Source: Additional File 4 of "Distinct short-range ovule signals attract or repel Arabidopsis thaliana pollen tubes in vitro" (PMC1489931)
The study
The authors pollinate a cut stigma and style, lay it on agarose growth medium, and place excised ovules about 2 mm away. Pollen tubes leave the cut style and grow across the medium. They film how the tubes behave near ovules, and vary ovule age, condition and species in other assays.

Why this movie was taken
It is one of two example movies of several pollen tubes near the same ovule. Pollen carries LAT52:GFP (Columbia background), a pollen-specific reporter, so pollen tubes are green. Stigma, style and ovules come from the male-sterile mutant ms1 (Landsberg background), whose female parts are unaffected. For this type of assay only 20-30 pollen grains were put on each stigma, so that single tubes could be followed. Single panel, wide-field fluorescence, apparently merged with bright field (shown dark blue); one frame every 10 min, printed clock 0 to 80 min. Scale bar 100 µm.

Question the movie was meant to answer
When more than one pollen tube comes near the same ovule, what does each tube do over time?

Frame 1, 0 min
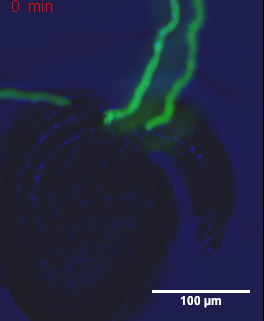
An excised Arabidopsis ovule is being approached by three pollen tubes, each the tip-growing vegetative cell of a pollen grain that normally carries two sperm cells. LAT52:GFP reports the tube cytoplasm; the sperm are not separately marked. The ovule's curved integuments enclose the female gametophyte, and its stalk, the funiculus, bends down alongside the body. From other work, synergid cells just inside the micropyle secrete short-range attractants, including LURE peptides, and a tube that arrives there enters, bursts and delivers its sperm. Usually only one tube is admitted per ovule. Without septum or placenta to route the tubes, this assay asks whether competing tubes all target the ovule or whether one arrival changes how the others behave.

One tube is already ahead: it has bent sharply toward the ovule, and its bright, slightly irregular tip lies where the integument layers converge near the funiculus, probably at the micropyle. A second tube has turned the same way, with its tip about 40 µm behind near the funiculus base, while a third lies along the outer integument on the opposite side. These bends suggest guidance, but a single frame cannot show growth or entry. The diffuse GFP haze nearby is probably out-of-focus tube, so I would not read it as discharge.

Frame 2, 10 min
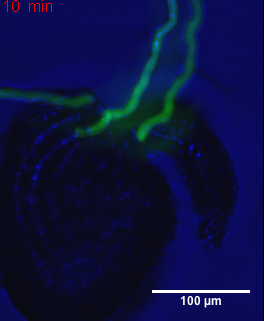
The leading tube has entered the ovule, which supports the earlier guess that its tip was at the micropyle. It has extended about 35 µm in 10 min, curving inward along the integuments. Its new segment keeps almost the same width as the tube outside, so the tissue is not visibly squeezing it; its GFP is dimmer, as expected beneath light-scattering integument cells. The GFP still ends in a defined tip with no spreading patch, so there is no sign of discharge; it is probably still growing toward the synergids.

The second tube has grown only about 15 µm, and its tip has swung away from the micropyle, toward the junction of funiculus and ovule body. This could be an early response to the first tube's entry, but contact with the ovule surface or ordinary wandering could also turn it. The third tube has advanced roughly 25 µm along the outer integument toward the micropylar end, so entry by one tube has not immediately stopped or diverted every competitor.

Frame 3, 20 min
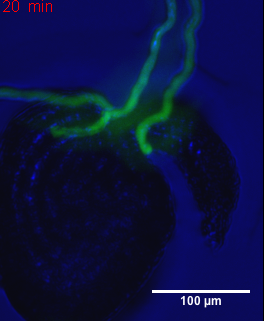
The first tube is still burrowing through the ovule toward the female gametophyte, adding about 25 µm beneath the integument layers. Its blunt, confined GFP tip means it has not visibly burst, so any change in its rivals so far precedes discharge.

The rivals now differ clearly. The third tube has rounded the end of the ovule, bent inward and advanced roughly 20 µm to meet the first tube at its entry point. Its tip cannot be separated from the first tube there, so entry is unproven. This turn suggests that micropylar attraction persists after one tube enters, although following the ovule surface could also bring it there.

The second tube keeps curving away from the micropyle and has grown about 15 µm to the cleft between funiculus and ovule body. Continued turning makes brief wandering less likely and fits lost attraction or repulsion, but the third tube's approach argues against a uniform block; contact guidance along the funiculus remains possible.

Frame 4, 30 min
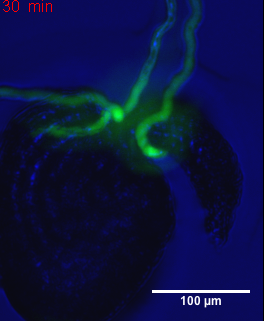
The third tube has not followed the first into the ovule. Its GFP is now concentrated in a compact, bright knob lying across the entry point on the funiculus side, only about 10-15 µm on in the plane of view. The tube came within contact range of the micropyle and apparently passed over it, so the inward turn at 20 min was not entry. Its growth may be slowing as it loses direction, but the knob could equally be the tube seen end-on as it climbs or dives over the ovule surface, which would hide part of its growth.

The second tube has grown about 20 µm and hooked around the funiculus base, now heading away from the micropyle. Its brightest part is the bend of the hook, with a dimmer tip about 15 µm beyond, so it is still elongating and being redirected rather than dying. Two rivals missing the opening favours lost attraction or short-range repulsion, but contact guidance could still explain the hook.

The first tube has pushed about 20 µm deeper, its end fainter and less distinct, while its shank outside looks mottled, probably from vacuolation as cytoplasm moves forward. No discharge patch is visible, so the rivals' diversion still appears to precede bursting.

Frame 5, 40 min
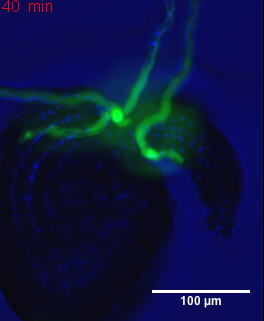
The two rivals now grow away from the micropyle while the first tube continues inside. The second tube has grown about 20 µm along the funiculus, with a slight wave in its path, and its tip points away from the ovule body. The third tube has emerged beyond its knob with a short, dimmer tip, about 10-15 µm long and heading toward the funiculus, so it was not arrested, and it has not entered.

The bright spots of both rivals stayed put as the tips moved on. They are therefore probably bends where each tube runs through the depth of focus, and the third tube's short advance in the plane of view may understate its real growth.

The first tube has added about 15-20 µm, close to its previous step, and has begun to turn along the curve of the integument layers, leaving a small bright spot at the bend. It is growing more slowly than at entry but not stalling. No discharge is visible. Sustained departure by both rivals strengthens the case for lost attraction or short-range repulsion before bursting, although the funiculus surface may still be steering the second tube.

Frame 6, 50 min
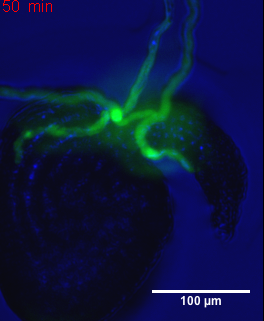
The third tube is now clearly growing away from the micropyle. It has extended about 25-30 µm, roughly twice its previous step in the plane of view, across the base of the funiculus to the second tube's shank, where its tip can no longer be separated. It is therefore not damaged. Its earlier short steps fit a tube that stalled near the opening and then lost or was repelled from that target, but growth up or down over the ovule surface at the knob could explain them too. The second tube has added about 15 µm along the inner edge of the funiculus, still moving away; surface guidance remains possible for both.

The first tube keeps a steady pace inside the ovule. It has grown about 20 µm and completed the turn it had begun, now following the curve of the integument layers, with the small bright spot still marking the bend behind it. It is probably still being guided or channelled by surrounding tissue, but its position relative to the female gametophyte is unclear. Its GFP remains confined, so the rivals are still diverging without visible discharge.

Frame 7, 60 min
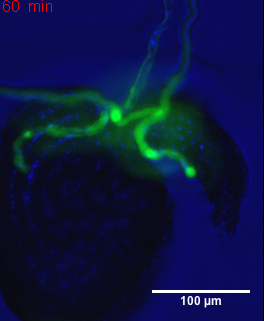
The first tube is still growing inside the ovule. It has added roughly 10-15 µm and turned again, now inward from the integument curve, perhaps toward the female gametophyte, although its target is not visible. Its GFP remains confined to the tube, with no discharge patch. Outside the ovule its shank has dimmed in the middle, leaving GFP mainly along the edges. This fits a growing central vacuole as cytoplasm moves toward the tip, probably sealed off behind by callose plugs, which are not visible here.

Both rivals show little forward progress in the plane of view. The second tube now ends in a bright, rounded knob on the funiculus, almost where its tip was. It may have stalled and swollen, or turned through the depth of focus, as its earlier bright bends suggest. The third tube shows only a new bright spot where it meets the second tube's shank, which could be its tip or simple overlap. Neither has returned to the micropyle, so their diversion persists while the first tube appears intact.

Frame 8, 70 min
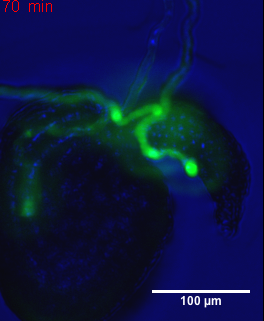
The first tube has probably burst, most likely inside the female gametophyte. A diffuse GFP patch about 20 µm wide, twice the tube's width, now reaches about 45-50 µm beyond its former tip, brightest at the far end. The tube had added only about 10-20 µm per 10 min over the previous half hour, so this sudden broad spread fits cytoplasm released under turgor, probably into the receptive synergid, better than growth. The segment inside the ovule has dimmed but still holds GFP, and the shank outside is nearly empty, continuing a loss that began well before. From other work, discharge frees the two sperm, but neither sperm nor fertilization can be seen here.

Discharge came between 60 and 70 min, well after both rivals had turned away. Released contents therefore cannot have started their diversion, although some earlier signal from the first tube or ovule could have.

The rivals keep their GFP near the ovule, so they have not burst. The second tube's end has become brighter and broader without advancing in the plane of view. It looks like the same tube's earlier bend, so growth through the depth of focus is as likely as a swollen, stalled tip. The third tube's end at the second tube's shank has also brightened without clear advance.

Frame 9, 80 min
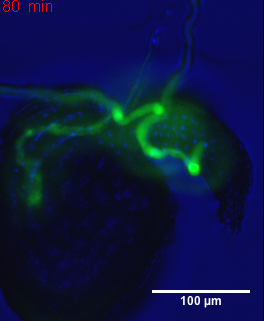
The second tube is still growing, but no longer away from the micropyle. A new segment about 25-30 µm long runs from its bright knob back across the funiculus, leaving the tip about as far from the micropyle, roughly 100 µm, as before. The knob has barely moved, so it is probably a bend through depth where the tube rounds the inner edge of the funiculus. This renewed growth makes damage or exhaustion an unlikely reason for its diversion, and the sharp turn over the funiculus suggests that the surface helps steer it now. The third tube shows no clear advance; its end is a bright, round spot at the second tube's shank, which could be a stalled tip or growth in depth.

The first tube has not grown on. The far edge of the GFP patch has drawn back by about 10 µm, which fits settling or redistributing contents rather than an advancing tip. Its shank outside is a dim pair of edges, while GFP is clearer again inside the ovule, probably from leftover cytoplasm and a change of focus. Discharge remains likely, but fertilization is unseen.

By the last frame only one tube has visibly entered. That fits lost attraction or short-range repulsion before discharge, though surface guidance is not excluded.

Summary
Pollen tubes grow at their tips, normally carrying two sperm cells each. From other work, synergids attract them to the micropyle and an ovule usually admits one. Here three LAT52:GFP tubes approached one ovule. The leading tube, already at the probable micropyle at 0 min, entered by 10 min and wound about 120 µm beneath the integuments by 60 min, slowing from about 3 to 1-2 µm per min and turning twice. Its outer shank lost GFP as cytoplasm probably moved forward. Between 60 and 70 min a diffuse GFP patch appeared 45-50 µm beyond its tip, so it probably discharged into the female gametophyte, although sperm and fertilization are unseen.

The second tube turned from the micropyle at 10 min, hooked around the funiculus base by 30 min, grew along the funiculus until 50 min and by 80 min had turned back across it, about 100 µm from the micropyle. The third reached the entry point at 20 min, advanced little in the plane of view at 30-40 min, then crossed the funiculus base to the second tube by 50 min, with no clear advance afterward.

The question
The movie answers this clearly for what each tube does, partly for why. One tube enters (0-10 min) and probably discharges (60-70 min). The second, which had turned toward the ovule at 0 min, veers off by 10-20 min and grows along and then across the funiculus (40, 80 min). The third reaches the entry point (20 min), pauses or bends there, then leaves (40-50 min). Neither rival visibly enters. Both diverge before visible discharge, so released contents cannot have started it. Lost attraction or short-range repulsion from the occupied ovule fits; in intact pistils too, a block to second tubes begins before the first reaches the micropyle (PMC11169409). Surface guidance remains possible, and one ovule without an unoccupied control cannot separate these.

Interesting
1. The third tube reached the micropyle after entry, advanced only about 10-15 µm per 10 min in the plane of view, then left at 25-30 µm per 10 min. Residual attraction may have given way to rejection. I am unsure it truly slowed, because its bright knob suggests a bend through depth that hides length. Test: track tips in 3D at short intervals, with and without a first tube inside.

2. The first tube's shank lost GFP steadily from early on, about three quarters of it near the ovule between 10 and 80 min, starting long before probable discharge. The second tube's shank farther from the ovule emptied almost as much although it did not burst, so an empty shank does not report discharge. The third tube's shank stayed steady, so bleaching alone is unlikely. Cytoplasm may move forward behind callose plugs. I am confident of the dimming, less of the cause. Test: aniline blue staining and a vacuole marker.

3. The funiculus's free end swung about 30 µm away from the ovule body over 80 min, starting before the second tube reached its inner edge. In another movie of this study, an ovule that no tube reached opened its funiculus in the same way, so a push by the tube is not needed. Tissue swelling or wound-related bending after excision is more likely. The movement is fairly certain, the cause unknown. Test: vary medium osmolarity.

